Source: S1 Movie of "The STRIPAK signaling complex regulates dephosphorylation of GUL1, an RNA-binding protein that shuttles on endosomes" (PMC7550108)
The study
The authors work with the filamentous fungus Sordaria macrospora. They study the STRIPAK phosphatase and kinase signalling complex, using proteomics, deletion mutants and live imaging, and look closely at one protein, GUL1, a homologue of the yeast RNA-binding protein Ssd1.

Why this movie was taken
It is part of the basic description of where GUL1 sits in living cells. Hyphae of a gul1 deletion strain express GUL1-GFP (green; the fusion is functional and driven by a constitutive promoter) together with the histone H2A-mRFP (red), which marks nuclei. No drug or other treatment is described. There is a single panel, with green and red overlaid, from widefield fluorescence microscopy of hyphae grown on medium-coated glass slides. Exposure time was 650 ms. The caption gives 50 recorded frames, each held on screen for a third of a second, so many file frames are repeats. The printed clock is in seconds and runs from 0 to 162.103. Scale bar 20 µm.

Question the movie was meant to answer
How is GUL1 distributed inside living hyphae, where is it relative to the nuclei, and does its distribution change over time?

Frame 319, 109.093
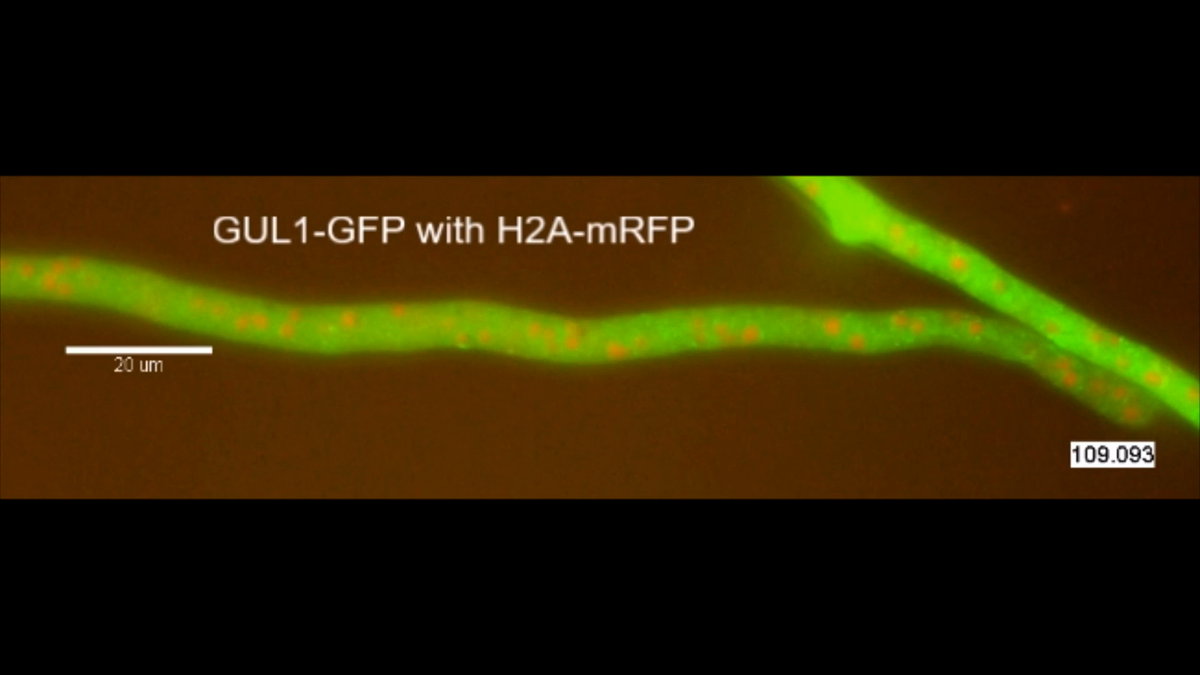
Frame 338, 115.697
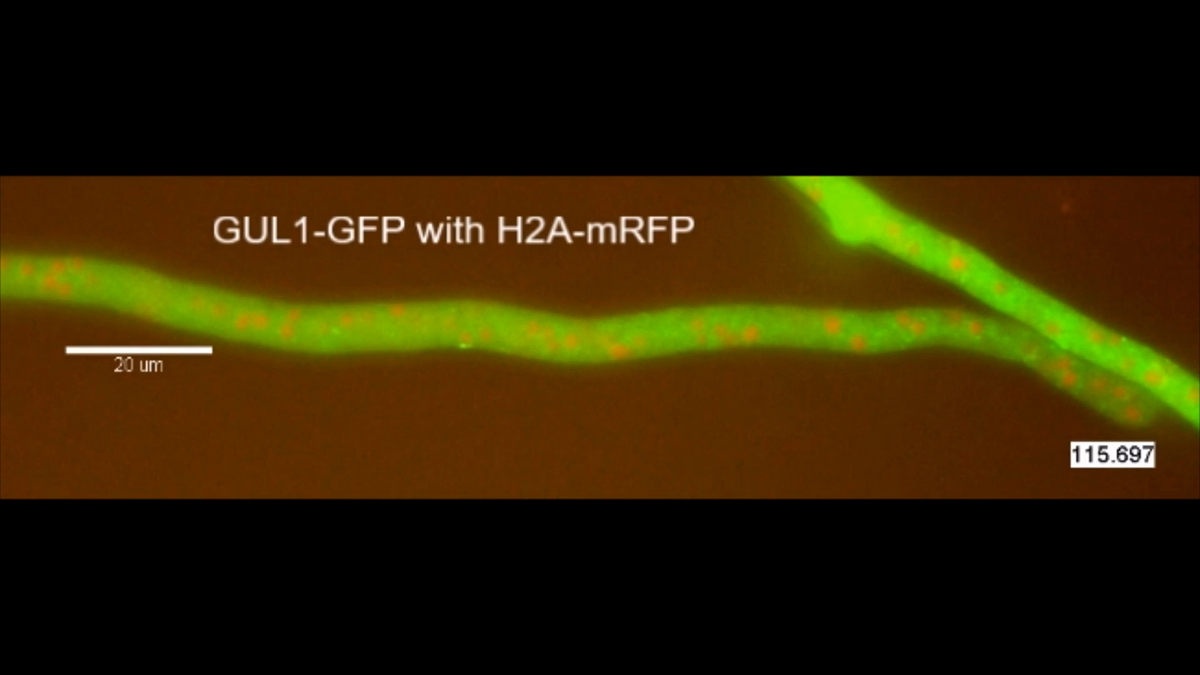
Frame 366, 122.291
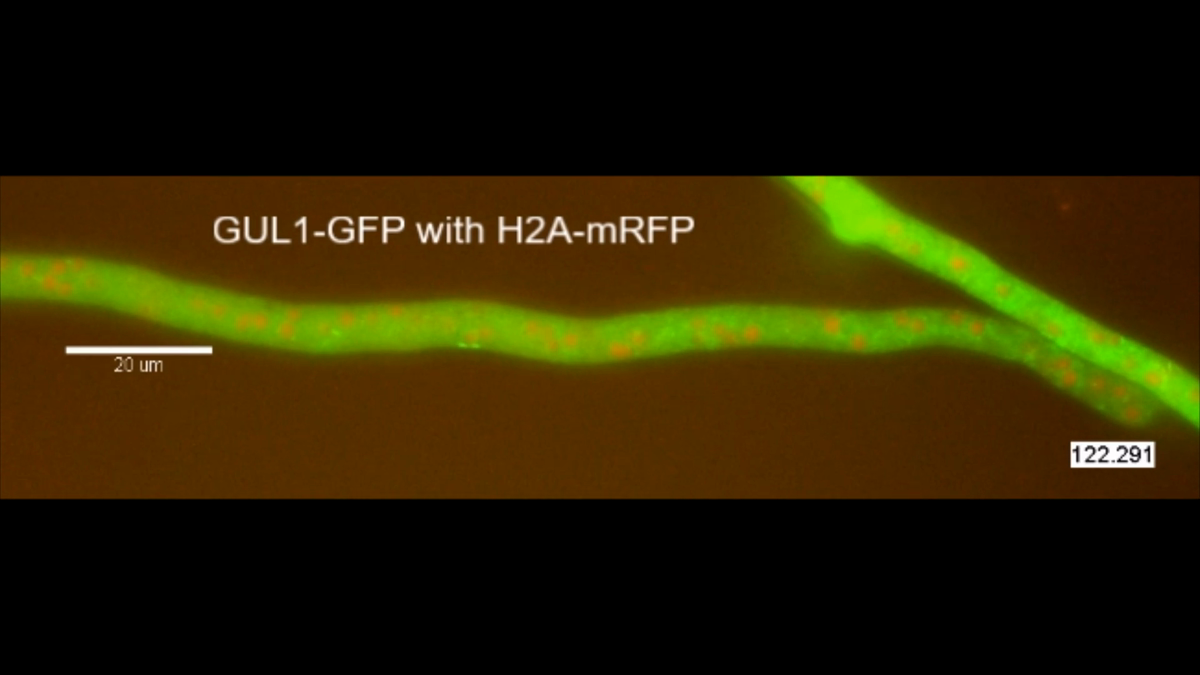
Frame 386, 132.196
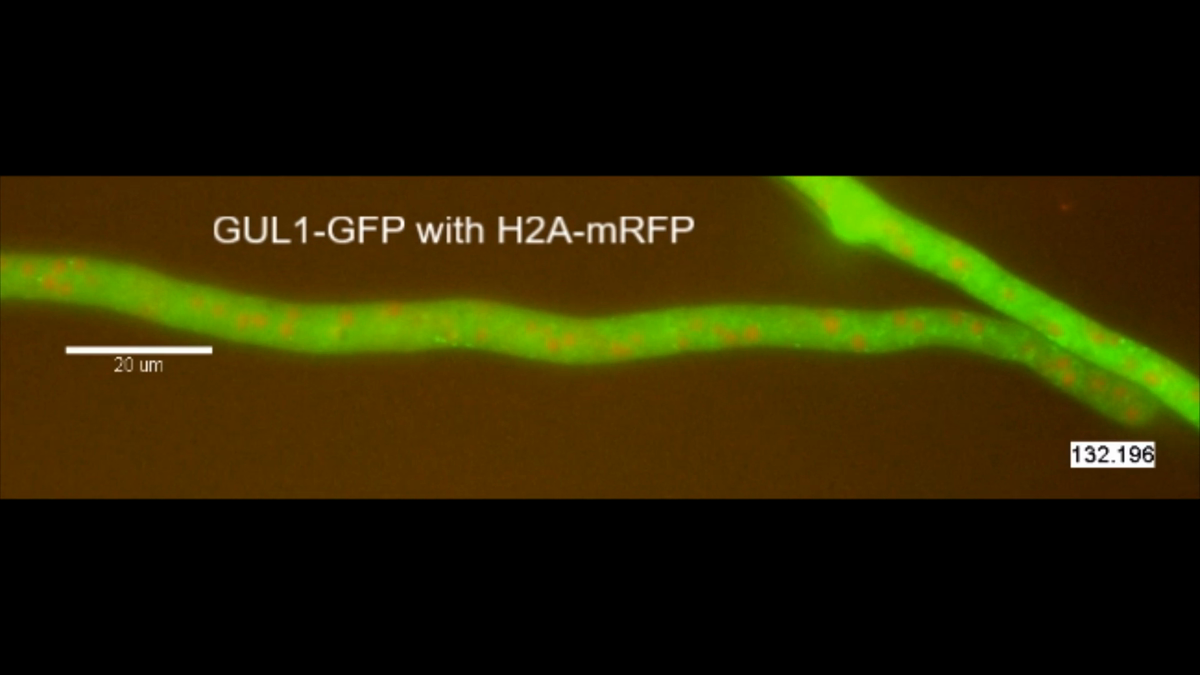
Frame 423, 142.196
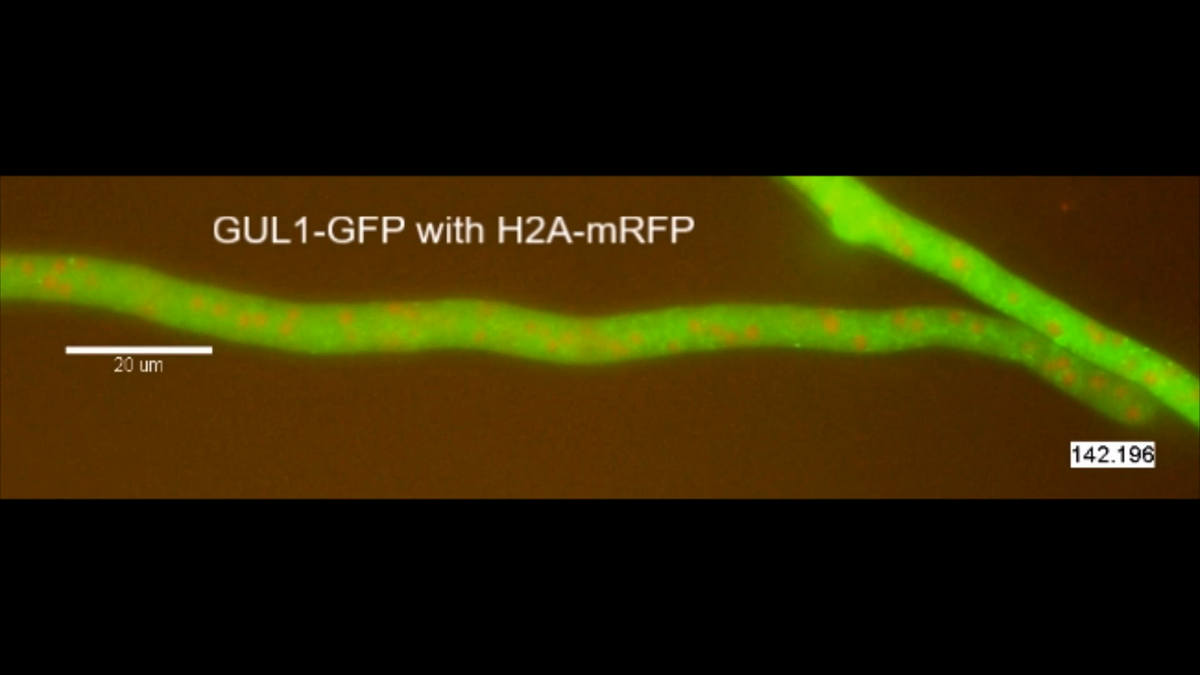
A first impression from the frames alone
GUL1 spots lead the nucleus after it reverses, so the leading side may not be fixed. Seen: the nucleus and its bordering GUL1 spot creep toward the tapered end, the spot becomes a broken streak reaching both sides of the nucleus at 122 s, then the nucleus reverses and the brightest spot leads it by about 2 µm until about 139 s. Inference: a particle fixed to one face should trail after a reversal unless the nucleus rotates. Leading on the new side suggests that particles on both sides take turns, that the organising site swings round, or that nucleus and particle share one track. The streak before the turn could mark opposing pulls. This is one event and the link is uncertain.

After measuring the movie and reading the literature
GUL1 spots stay beside one turning nucleus
In one fungal nucleus that moved back and forth, the GUL1 protein spot stayed mostly on the same side, so it trailed in one direction and led in the other without having to switch sides, and its reported lead was inflated because the two colours were recorded about two seconds apart.

This is one nucleus in one movie, with no marker of the spindle pole or of microtubules. Whether GUL1 is attached to the nucleus could be tested only weakly: a window that travels with the nucleus captures little more spot signal than the best stationary window (41.9 v 38.9).

What is seen is clear enough. The nucleus creeps about 2 µm toward the tapered end, turns at about 119-122 s and travels nearly 8 µm back, with bright GUL1 spots on its lower edge; a neighbouring nucleus scarcely moves.

Two findings change the meaning. First, red was recorded before green. Nuclei exclude GUL1, so each is also a dark hole in green, and here that hole runs ahead of the red image by 0.57 of the next step (r = 0.94), about 1.9 s. Other fast nuclei agree (52 steps ahead, 10 behind), although the overall correlation is modest. Measured against the green hole, the brightest spot leads after the turn in 2 of 3 frames, by at most 1.1 µm rather than 2, and by 135.6 s it is 4.5 µm behind.

Second, the nucleus turned twice. It was first moving left with the spot ahead, then right with the spot behind, then left with it ahead again. The dominant spot is on the left in 6 of 6 single-spot frames, and the left side is brighter in 12 of 13 frames, though four late margins are slight. A particle that keeps one side would behave in this way. The first reader assumed that the spot had led before the final turn; it had not. No change of side is required.

The likeliest account is a GUL1 cluster held beside one side of the nucleus, with beads later left on the cell edge. A patch or track at the edge, shared but not attached, remains a serious rival: two beads stay nearly still as the nucleus leaves, and moving nuclei in general show no excess of spots in front.

The single-colour Δpro45 movie, which has no delay, gives partial support. Both dark bodies that moved more than 2 µm kept a spot ahead; of four that moved less, two did and two did not. They are presumed, not proven, to be nuclei, and none gave a scorable turn.

The paper already places some GUL1 beside nuclei in this movie and suggests spindle poles. Its other figures concern fast particles. Studies of Podospora and an oomycete already discuss fixed and alternating pulling sites. What remains is a small new example, and a warning about reading leads from sequential colours.

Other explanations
(a) Unattached GUL1 beads, slow or still, on a track or patch at the cell edge that the nucleus also uses: about 33%. For: still beads; fixed window nearly as good; GUL1 moves with Rab5 endosomes on microtubules. Against: spot steps match nuclear steps before 129 s (r = 0.88).
(b) First reader's reading, particles on both sides take turns or the organising site swings round: about 10%. For: flanking beads at 119-122 s. Against: the left side was already the brighter one before the turn.
(c) Chance passage of unrelated spots: about 7%. Against: 0 of 2,106 copies of the path placed elsewhere on this hypha or at other times reach the observed intensity (maximum 37.4 v 41.9); this shows that the bright patch is unusual there, not that it is attached, and the patch was chosen because it was bright.
(d) Colour delay alone: explains about half of the 2 µm lead, not all of it.
(e) Focus change: the field changes abruptly at about 96-99 s, so identity cannot be carried back before then.

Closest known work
Nearest: PMC7550108 (opened in part): same protein and movie, GUL1 beside nuclei, suggested pole location. Left as new: the description of one spot cluster through two turns, and the delay between colours.
PMC13556228 (opened, passages): Podospora male nuclei make U-turns (same front) or simple reversals (rear becomes front); the authors infer one or two pulling sites. Same question; differs in cell type and has no GUL1.
PMC10512220 (opened, passages): Neurospora GUL-1 aggregates travel on microtubules and associate with peri-nuclear/ER areas under stress (partly citing Herold et al. 2019, not opened); no scoring of nuclear movement in those passages.
PMC6775453 (opened, passages): oomycete centrosome at the leading tip of actively moving nuclei and trailing end of passive ones; similar logic, other organism, with a real centrosome marker.

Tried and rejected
Population lead test in the main movie: none (60 moving nucleus-steps, 45% ahead centred on red, 50-52% after delay correction). Automatic list of 20 reversals: mostly sub-micron jitter or mislinks, so no further turns could be scored. Fixed-window control: nearly as good as co-moving; it lowered my confidence in attachment. Leftmost-spot correlation (0.94) is biased to the left once several beads exist and is not relied on. S10 kymograph was corrupted by the printed label, so 2-D tracking was used; S10 pair A's 5 s steps correlate only 0.44, and its body tracks include weak detections. S2, S3, S9: nuclei not confidently resolved in sample frames.

